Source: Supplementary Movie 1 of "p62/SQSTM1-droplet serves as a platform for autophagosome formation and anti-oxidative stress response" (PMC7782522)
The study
The authors examine the structures that the protein p62 (SQSTM1) makes in the cytoplasm of cells. p62 binds ubiquitin and is a well-known substrate of selective autophagy, the pathway that encloses chosen material in membranes and delivers it to lysosomes. They ask what physical properties these structures have and how they relate to autophagy and stress responses.

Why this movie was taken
It is part of the basic description of p62 structures in living cells. The cells are Huh-1, a human hepatocellular carcinoma line with a high level of its own p62, here expressing p62 tagged with GFP. No drug treatment is stated for this movie. Single panel, greyscale: bright signal is GFP-p62; no other marker is shown. The paper describes confocal imaging with a 60x objective; whether each frame is a single plane or a projection is not stated. The printed clock runs from 0 to 3 h over 181 frames, so about 1 min per frame. Scale bar 5 µm.

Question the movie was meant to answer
What do the GFP-p62 structures look like, and how do they behave over time in living cells?

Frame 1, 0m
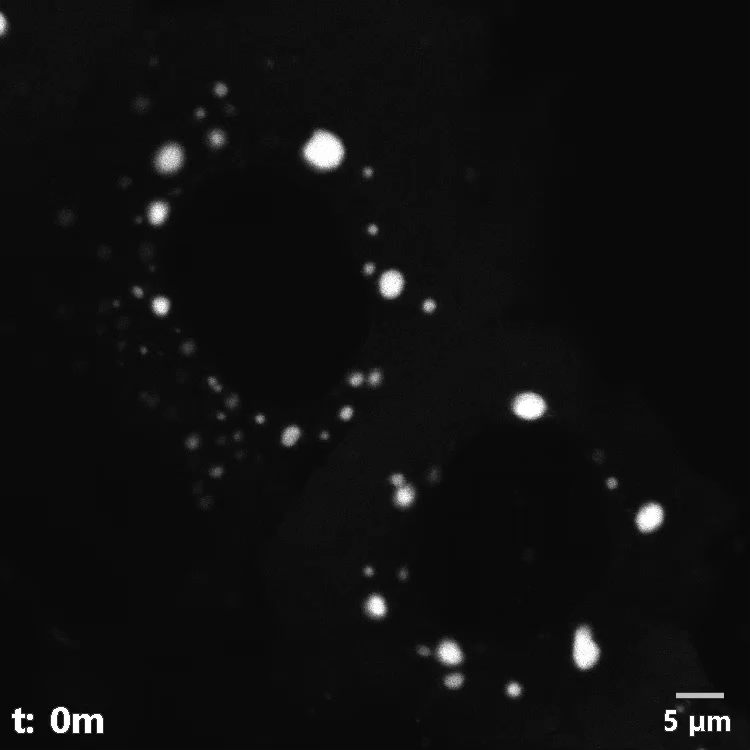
These two neighbouring Huh-1 hepatoma cells hold much of their GFP-p62 in compact cytoplasmic bodies. p62 is an adaptor: from other work, its PB1 domain links p62 molecules into filaments, its UBA domain binds ubiquitin chains, and together they cross-link into condensates. Its LIR motif binds LC3-family proteins on forming autophagosomes, so bodies can be engulfed and sent to lysosomes, while its KIR motif captures KEAP1 and so frees NRF2 to drive stress genes. Huh-1 cells carry abundant endogenous p62, which probably favours large bodies even without added stress.

At the start, each cell's bodies ring a large dark area, almost certainly the nucleus, which excludes most of the p62; only a faint dilute pool fills the cytoplasm. They range from under 1 µm to about 4 µm, and most are rounded, as surface tension would make a liquid. One elongated, pear-shaped body and several touching or closely spaced pairs could be fusing, separating, or merely adjacent. The largest would exceed a typical autophagosome of roughly 1 µm, so whole engulfment looks difficult.

A still image cannot distinguish liquid from gel or solid aggregate. The test is whether touching bodies merge and round up, and whether any shrink or vanish; without an LC3 marker, autophagy itself stays unseen.

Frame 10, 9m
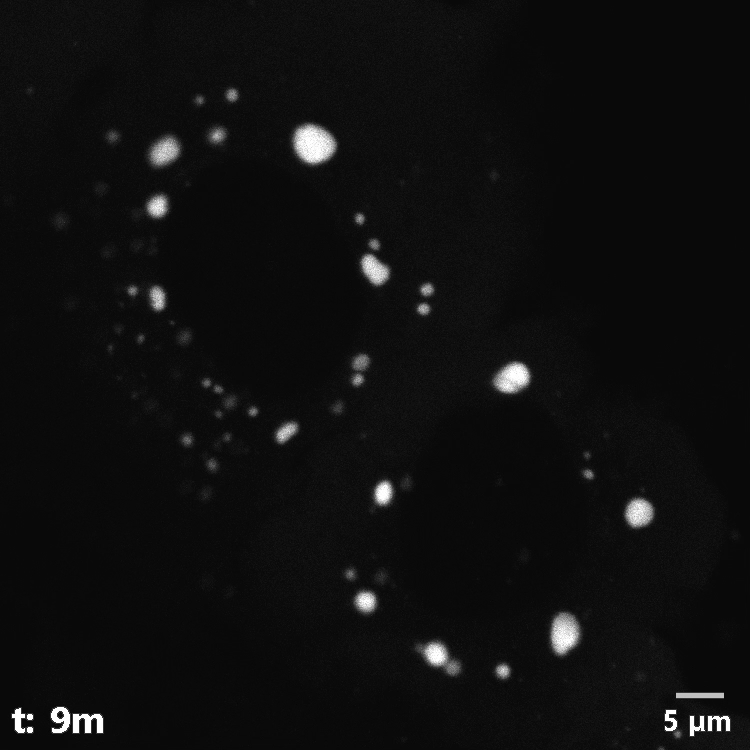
The p62 bodies are behaving like viscous, liquid-like droplets: they coalesce, relax and deform within minutes. In the lower cell, the unequal touching pair beside the nucleus first draws slightly apart, then by about 4 min becomes one body with a tapered end, which shortens into a smooth oval by 9 min. That sequence fits fusion followed by surface-tension rounding, made possible if p62–ubiquitin cross-links keep breaking and reforming. The pear-shaped body also loses its neck within about a minute, though it later stays oval.

Contact alone does not guarantee fusion: small bodies touching another droplet in this cell remain distinct, perhaps because they touch only in projection or something separates their surfaces. Rounding is also reversible. The body above the lower nucleus goes from oval to nearly round and back to oval, and one beside the upper nucleus becomes bean-shaped. Pushing by neighbouring organelles or cytoskeleton is a plausible cause, but fusion or rotation out of focus could contribute. No clear case of degradation is visible.

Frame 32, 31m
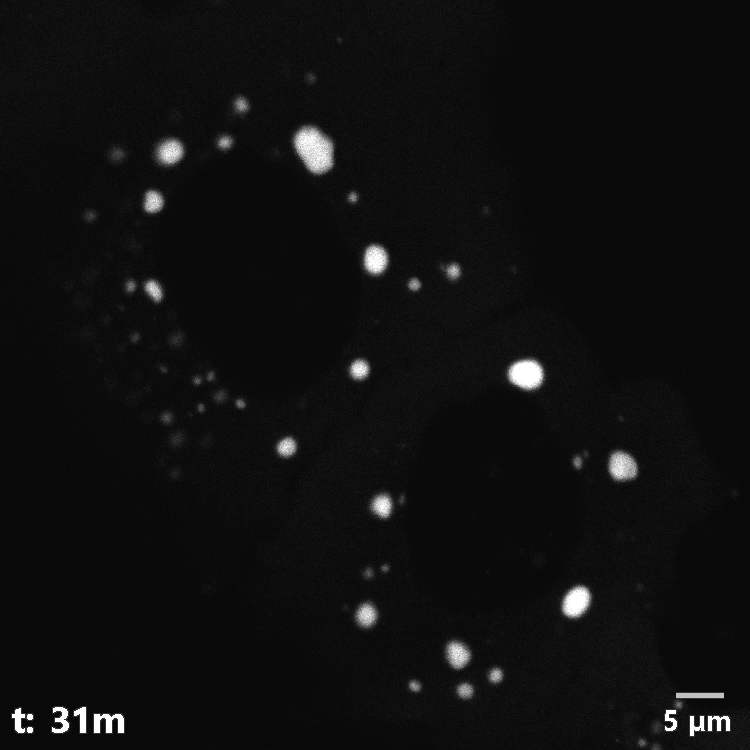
The p62 bodies keep coalescing selectively, which strengthens the liquid-like reading. In the upper cell, the touching pair beside the nucleus becomes one elongated body by 12-13 min and is nearly round by 14-16 min, so fusion and relaxation take only minutes. The nearby bean-shaped body probably absorbs its small neighbour: that droplet touches it by 17 min, is only a corner at 20 min, and the body is round by 21-22 min.

Contact or proximity is still not enough. In the lower cell, the two satellites touching a larger body move away intact, suggesting that their surfaces never truly joined. A close pair in the upper cell drifts apart and together without merging.

Forces from the crowded cytoplasm probably also deform the droplets. Across the upper nucleus, a body of about 2 µm is pinched at the waist into two lobes by 11 min, stays two-lobed for several minutes, then becomes a single tapered body by 25-31 min; it does not divide, and its nearly steady signal gives no sign that another droplet joined it. The largest body lengthens, while the outermost large body in the lower cell becomes notched around 27 min, then partly recovers. Fusion can account for fewer small bodies here, without invoking autophagy; dimming or shrinkage of others could reflect focus.

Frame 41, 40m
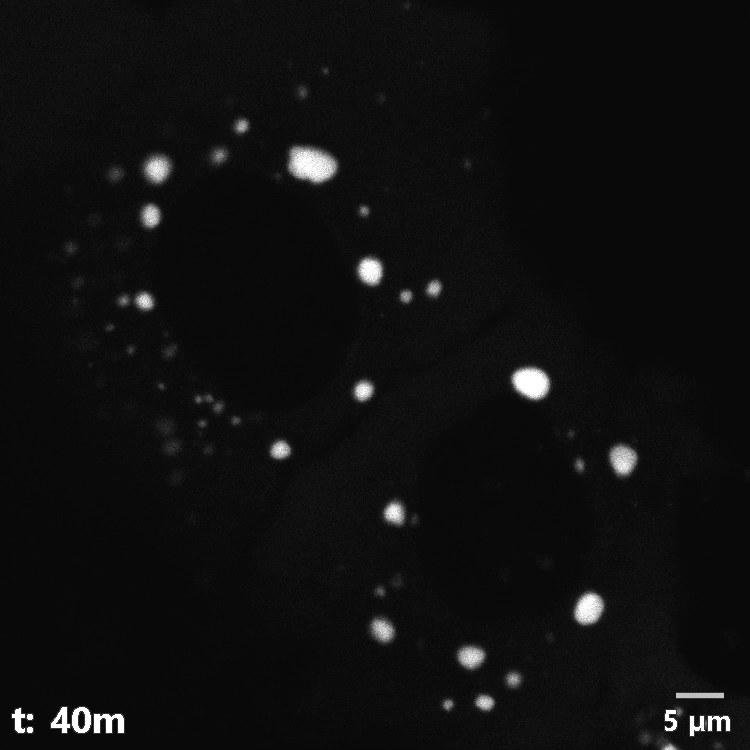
The p62 bodies mainly change shape rather than number in this interval, showing that their cohesion holds while the cytoplasm around them exerts force. The largest body, beside the upper nucleus, swings its long axis round and develops a waist by 34 min. It is plainly two-lobed at 36-37 min, but does not divide, and by 40 min the waist has shallowed, leaving an elongated, blunt body. Pulling or squeezing by organelles or cytoskeleton could pinch it until surface tension fills the waist again. Rotation of an already lobed body, or a second droplet entering focus and joining, could look similar.

Smaller bodies recover more fully: one beside the same nucleus turns angular around 34 min and is nearly round by 40 min, as expected if small droplets relax faster.

The small pair outside it repeatedly closes and separates without merging, so encounters still do not guarantee fusion. The major bodies all persist, giving no sign of bulk autophagic clearance.

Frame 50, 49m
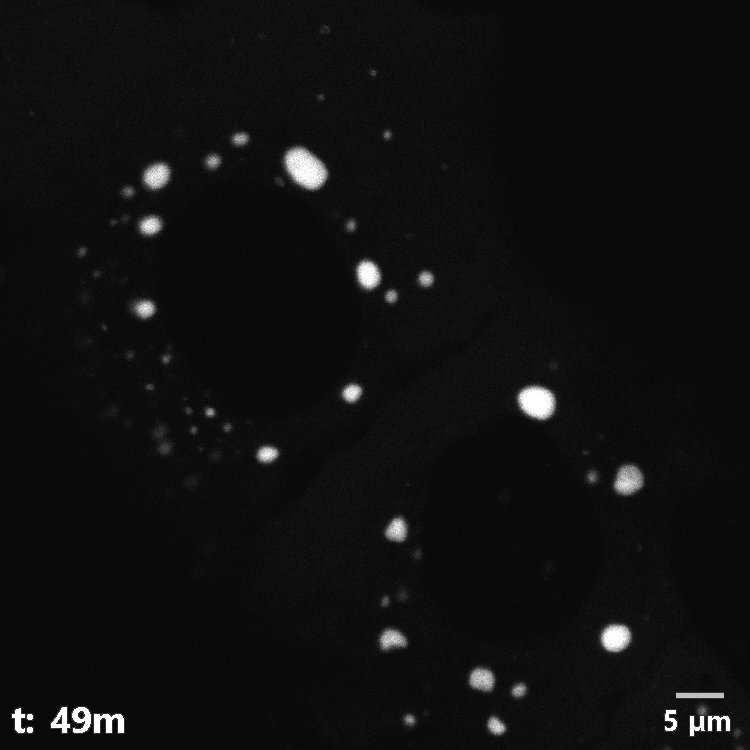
The p62 bodies are being deformed and are recovering, at rates that vary between droplets, as expected if surface tension competes with forces from the surrounding cytoplasm. The clearest recovery is in the lower cell: a large body beside the nucleus stretches to a tapered end by 42 min, then pulls in and is nearly round by 46 min, without shedding a visible fragment. In the upper cell, the largest body loses its remaining waist and becomes a smooth oval, so its lobes now behave as one cohesive droplet; it is still elongated, consistent with slower relaxation at larger size.

Other droplets are moving away from round. One in the lower cell goes from compact at 46 min to bean-shaped, then crescent-like by 49 min, while another beside the nucleus becomes triangular. An unlabelled organelle or cytoskeleton could be indenting them. Membrane wetting the droplet surface, which in other work can lead to piecemeal autophagy, is also possible, but no piece visibly detaches. In the upper cell, a small droplet now blurs into its larger neighbour; overlap or early fusion remains unresolved.

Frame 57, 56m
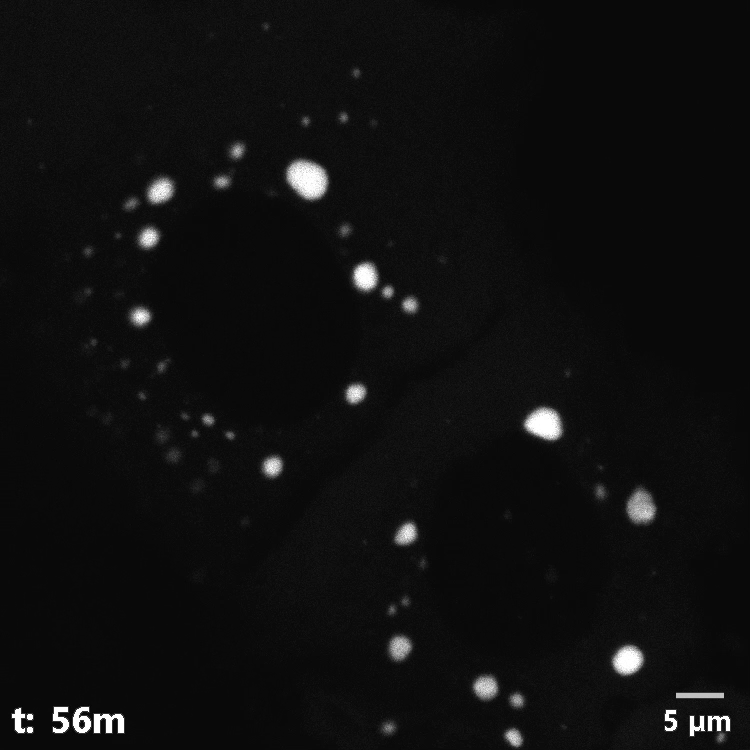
The p62 bodies again recover their shape after deformation, and the crescent-shaped one in the lower cell gives the clearest case. Its notch shallows by 51 min and is nearly gone by 52 min; after a brief irregularity at 54 min, the body is round by 55-56 min. It sheds no visible piece, so a temporary indentation by an unlabelled structure, filled by surface tension once released, explains this better than piecemeal autophagy. Rotation of a cup-shaped body could contribute.

In the upper cell, the largest body finally approaches a round outline, fitting slow relaxation of a large, viscous droplet. The small droplet that was blurring into its neighbour is no longer separate, and one round body remains: probably fusion, though loss of focus is possible. The two small droplets outside this nucleus approach each other but stay distinct.

Forces on the bodies persist: the large one capping the lower nucleus flattens, then becomes tapered from 54 min, and the dimmer one nearby grows a blunt point.

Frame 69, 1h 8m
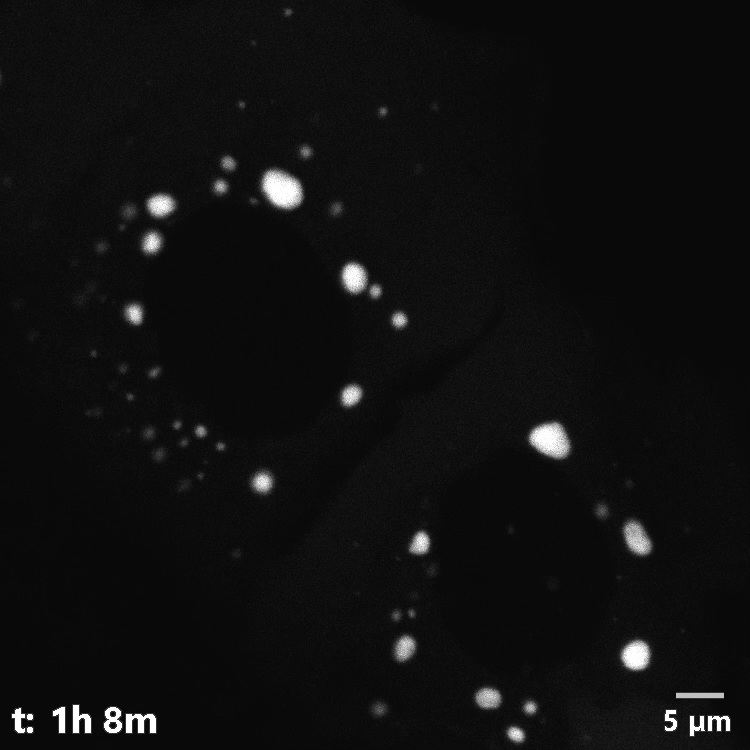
The p62 bodies stay intact but are being reshaped locally, with no clear fusion or loss among the large ones. In the upper cell, a small droplet comes up against the body beside the nucleus at about 1h 0m, separates by 1h 2m, then returns and is still distinct at 1h 8m. An unseen membrane or other barrier, or an offset in depth, could keep the two surfaces from joining.

In the lower cell, the dimmer outer body changes from broad with a blunt point to a narrower, elongated shape by 1h 8m. The body capping this nucleus rounds off its tapered end into an oval by about 1h 4m, then becomes angular again. The bright body nearby stays nearly round throughout, so the stress is probably local, such as crowding by organelles or pulling by cytoskeleton, rather than a cell-wide change; tumbling could contribute. The largest body in the upper cell also becomes more oval again, so its earlier near-rounding was not a final resting state.

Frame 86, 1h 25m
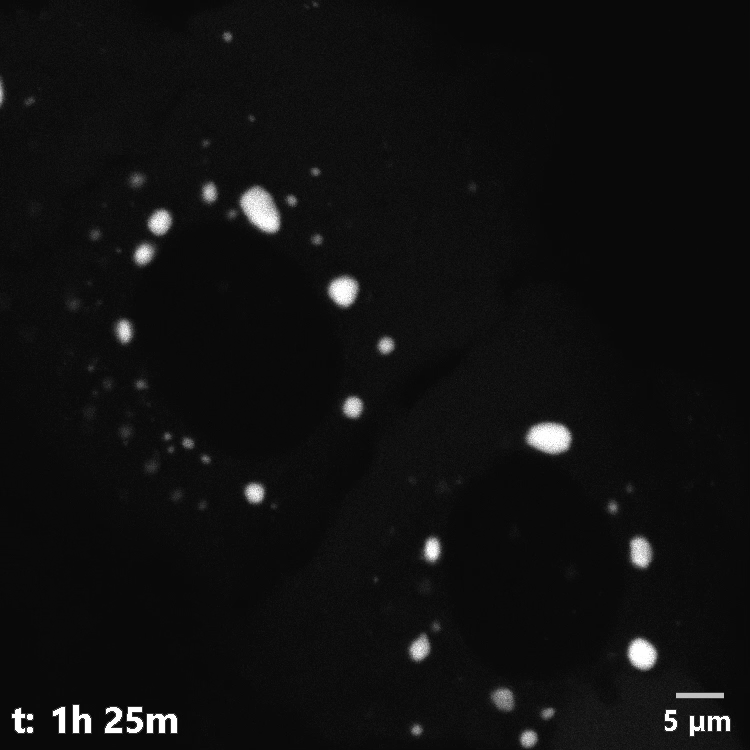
The p62 droplets resume coalescing, and this interval gives some of the clearest fusions so far. In the upper cell, the small droplet that had met, left and rejoined the body beside the nucleus is continuous with it by 1h 10-11m, forming a pointed protrusion. This broadens into a shoulder by 1h 14m, is largely absorbed by 1h 19m, and leaves a round, somewhat larger body by about 1h 21m. Joining is therefore quick, while rounding takes about 10 minutes, as in a viscous liquid. Whatever kept the two surfaces apart earlier was temporary, perhaps an intervening membrane or a depth offset.

That captured droplet was the inner member of the small pair that had repeatedly approached without merging; its outer partner stays single. A different small pair, beyond the largest body along the same nucleus, touches by 1h 17m and becomes one elongated body by 1h 21-22m, with a signal close to that of the two together, so it probably fused. In the lower cell, a tiny droplet is linked to a larger body by a thin bridge at 1h 24m and is only a pointed tip on it at 1h 25m, another probable capture.

Elsewhere deformation continues: the largest body stays elongated, and the angular one capping the lower nucleus becomes a broad oval. Fewer small bodies here again reflect merging more readily than autophagic clearance.

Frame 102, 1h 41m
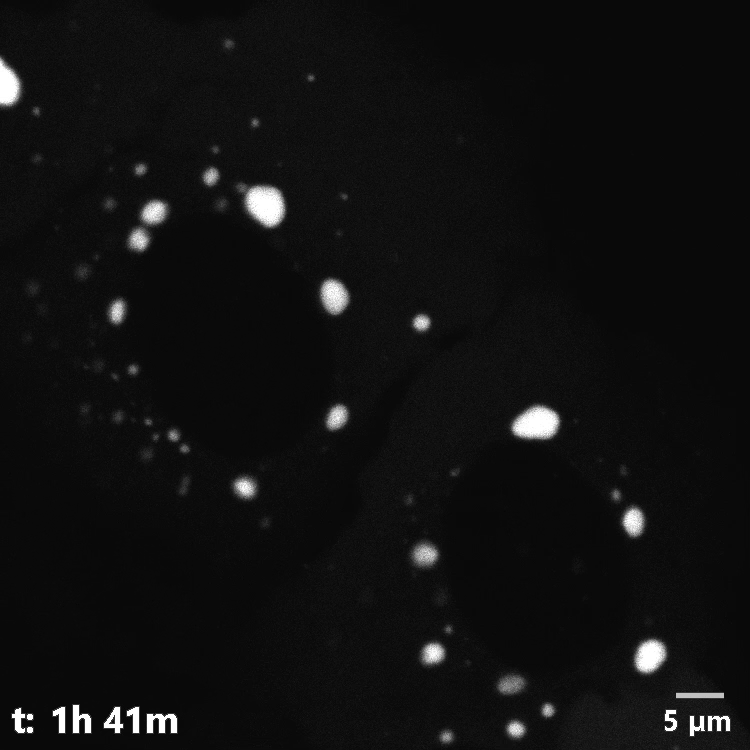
The p62 bodies keep joining and yielding to local forces without breaking up. In the upper cell, the largest body carries a thin protrusion on its outer side at 1h 33m, where a small droplet had been nearby. This shortens to a point by 1h 36m and then disappears, leaving a broader, more rounded body by 1h 41m. Capture of that droplet is likely, though the protrusion could be a briefly pulled-out tail.

The probable fusion product of the small pair beyond this body goes from oval to nearly round by about 1h 29m and stays single with a nearly steady signal, supporting true merger over overlap. In the lower cell, the tip left by the captured tiny droplet is drawn in by 1h 26m.

Also in the lower cell, the body previously elongated beside the nucleus becomes notched by 1h 30m, stretches into a rod by 1h 36m and is a compact oval by 1h 41m. It sheds no visible piece, again favouring temporary squeezing or turning over piecemeal autophagy. Across that nucleus, a narrow body becomes broader and dimmer; tumbling or a depth shift explains this better than degradation. The body capping the lower nucleus remains elongated, perhaps because surrounding structures keep confining it.

The outer droplet of the earlier right-hand pair, which never fused, wanders and ends about 3.5 µm away from where it was, so the cytoplasm moves even small bodies far enough to change their neighbours.

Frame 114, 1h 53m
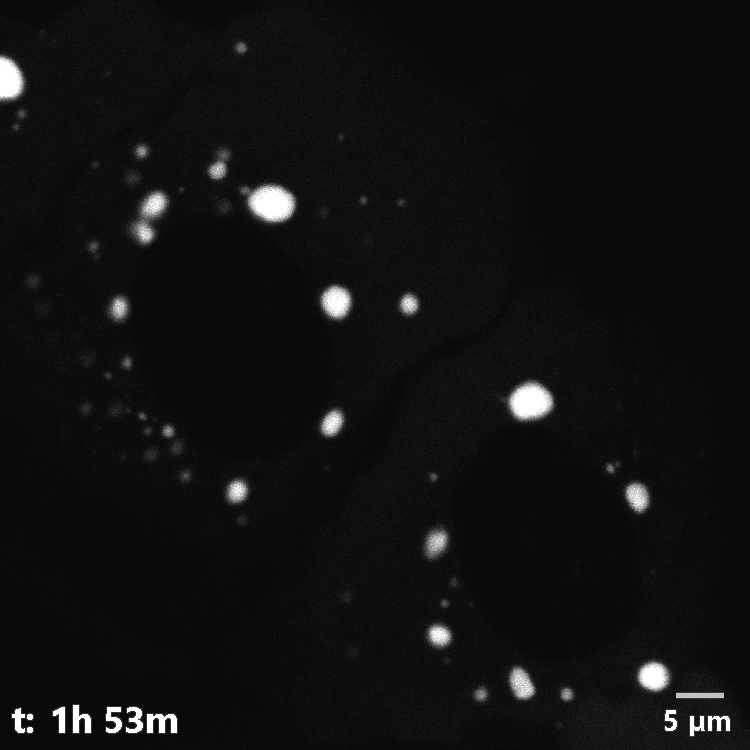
The p62 bodies produce another probable fusion while long-confined droplets relax. Below the lower nucleus, a dim body brightens, then nearly touches a small bright droplet from about 1h 47m and joins it at 1h 51m; by 1h 53m a single, fairly even, elongated body remains. Its signal equals that of the two partners just before contact, as expected if their p62 networks merged, and makes simple loss of either one from focus unlikely. Rapid merging of exchangeable p62 networks before slower rounding fits best. Because the dim body recovered its brightness before contact, its dimness probably reflected depth rather than degradation.

The body capping this nucleus changes from a broad, flattened oval to nearly round, so its persistent elongation was not a fixed solid shape; probably the surrounding structures that confined it have eased. The body beside the upper nucleus also rounds, while the largest body there becomes more oval again, so deforming forces remain local. The paired droplets on the opposite side of that nucleus draw together but keep a visible boundary, so fusion there is not established. No large body is clearly lost.

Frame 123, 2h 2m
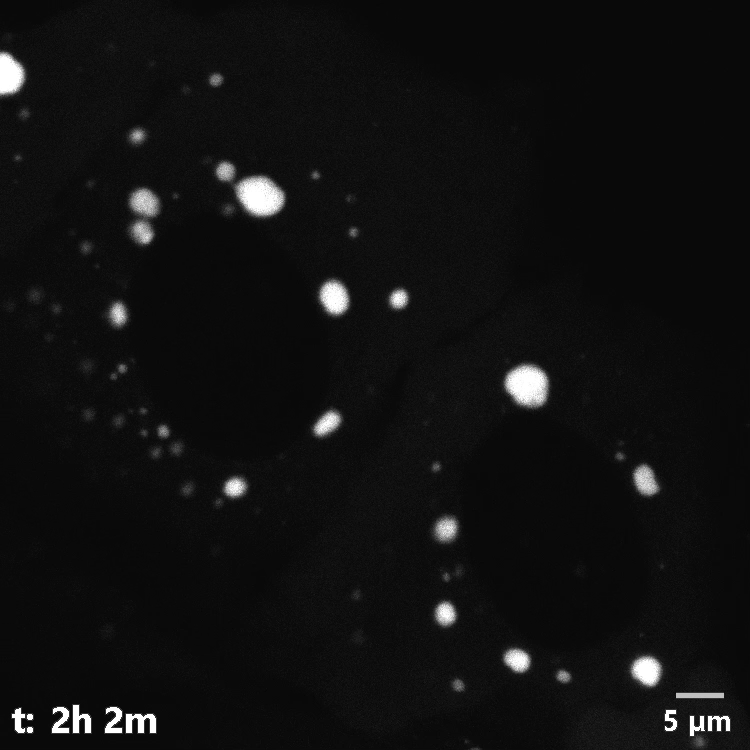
The p62 bodies complete a merger and relax while the cytoplasm keeps reshaping others. Below the lower nucleus, the probable fusion product from about 1h 51m stays single, broadens by 1h 56m and becomes a compact oval by about 2h 0m. This supports true fusion over overlap, with rounding again taking several minutes.

In the upper cell, a small bright droplet and its dim neighbour outside the largest body become one round droplet by about 2h 0m. They probably fused, though the dim one could have left focus. The merged droplet nears the largest body but stays distinct. The larger paired droplets beside this nucleus also remain separate; one is notched from 1h 54m to 2h 0m, then rounds without visible loss of material.

The body capping the lower nucleus becomes angular by 1h 56m, rounds by 1h 58m, then is slightly angular again. Another beside that nucleus bends, while one across from it rounds, consistent with local, changing forces from unlabelled organelles or cytoskeleton.

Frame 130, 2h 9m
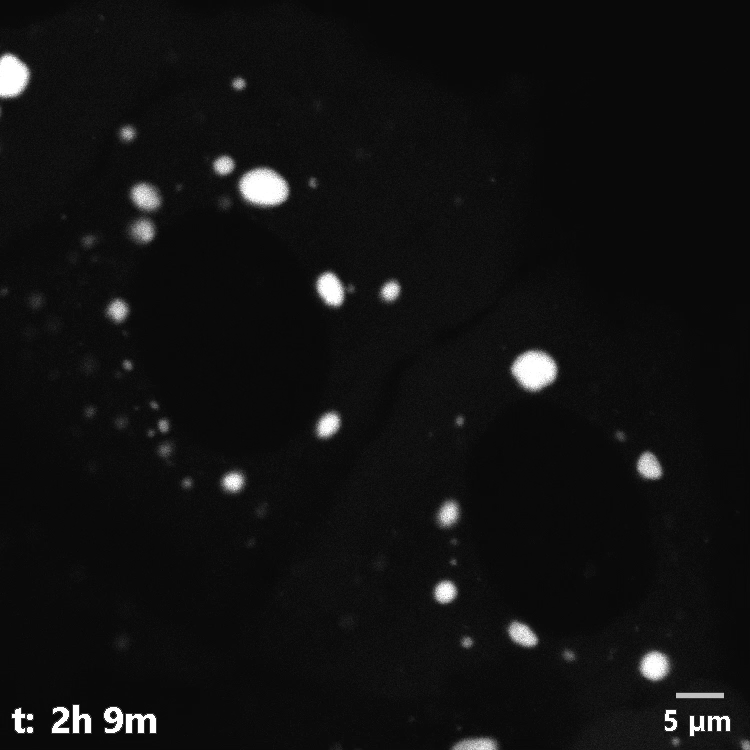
The largest p62 body in the lower cell shows a p62-poor pocket for a minute or two and then loses it, which fits a mobile interior but does not prove it. The body capping the nucleus is slightly angular at 2h 2m; at 2h 3m it contains a dark spot about 0.7 µm across, still present at 2h 4m, while its outline is notched on one side from 2h 3m to 2h 5m. By 2h 6m the spot is gone, and the body smooths into a broad oval by 2h 9m. An unlabelled vesicle or membrane finger may have indented or entered the droplet and withdrawn, letting p62 flow back. A fluid-filled vacuole, or an existing cavity moving through focus, could look similar. No piece visibly detaches, so piecemeal autophagy is not shown.

Local stresses continue: the bent body beside this nucleus becomes notched, then compact, while another lengthens and the body farthest out rounds. Tiny droplets between two bodies along the opposite side close up around 2h 7m, then lie apart at 2h 9m, so contact again fails to ensure fusion. In the upper cell, one member of the larger unmerged pair is bent into a bean shape at 2h 5-7m and fills out by 2h 9m. The largest body there smooths into an oval, and the droplet beside it stays separate.

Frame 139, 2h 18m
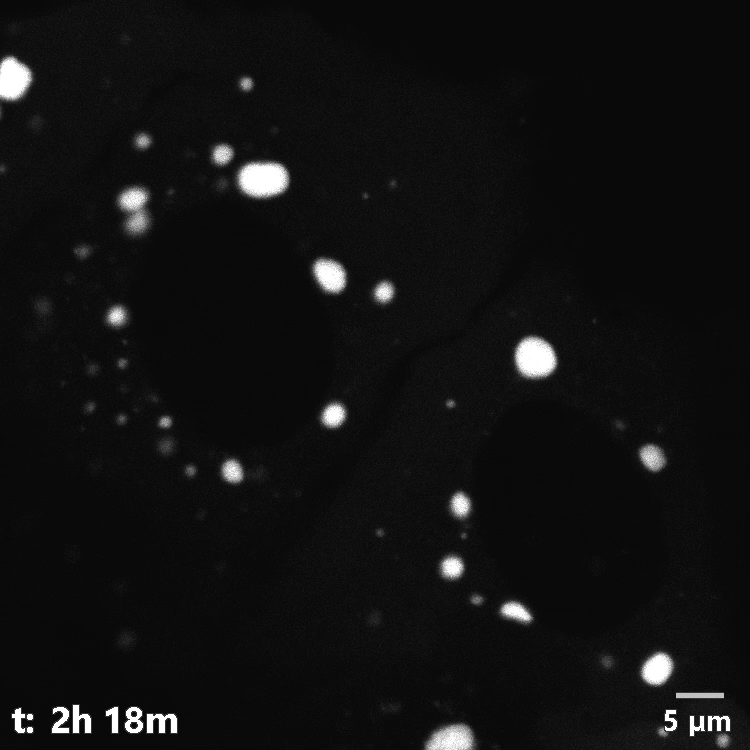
The p62 body along the far edge of the lower nucleus is drawn out and then begins to recover, showing that it can yield without breaking. From an oval at 2h 9m it becomes a teardrop by 2h 12m, with a thin tail lying along the nuclear edge at 2h 14-16m. By 2h 18m the tail has largely pulled in, leaving a short, slightly curved wedge, and no detached piece is visible. Squeezing between the nucleus and an unlabelled organelle, or cytoskeletal pulling, is plausible, with surface tension then retracting the tail. The body's smaller outline probably reflects turning or a depth shift, since it stays bright.

In the upper cell, two tiny droplets are probably captured. The oval body beside the nucleus carries a bump at 2h 10m where its neighbour had been; the bump disappears, leaving a broader body. Another droplet approaches the largest body from outside, touches it at 2h 10m and is only a small nub beside a notch at 2h 11m; the notch fills by about 2h 15m, and the body is then a blunt-sided oval, a shape that local forces may also help to hold. The larger pair now touches but keeps a boundary, so fusion remains unproven. The body capping the lower nucleus rounds.

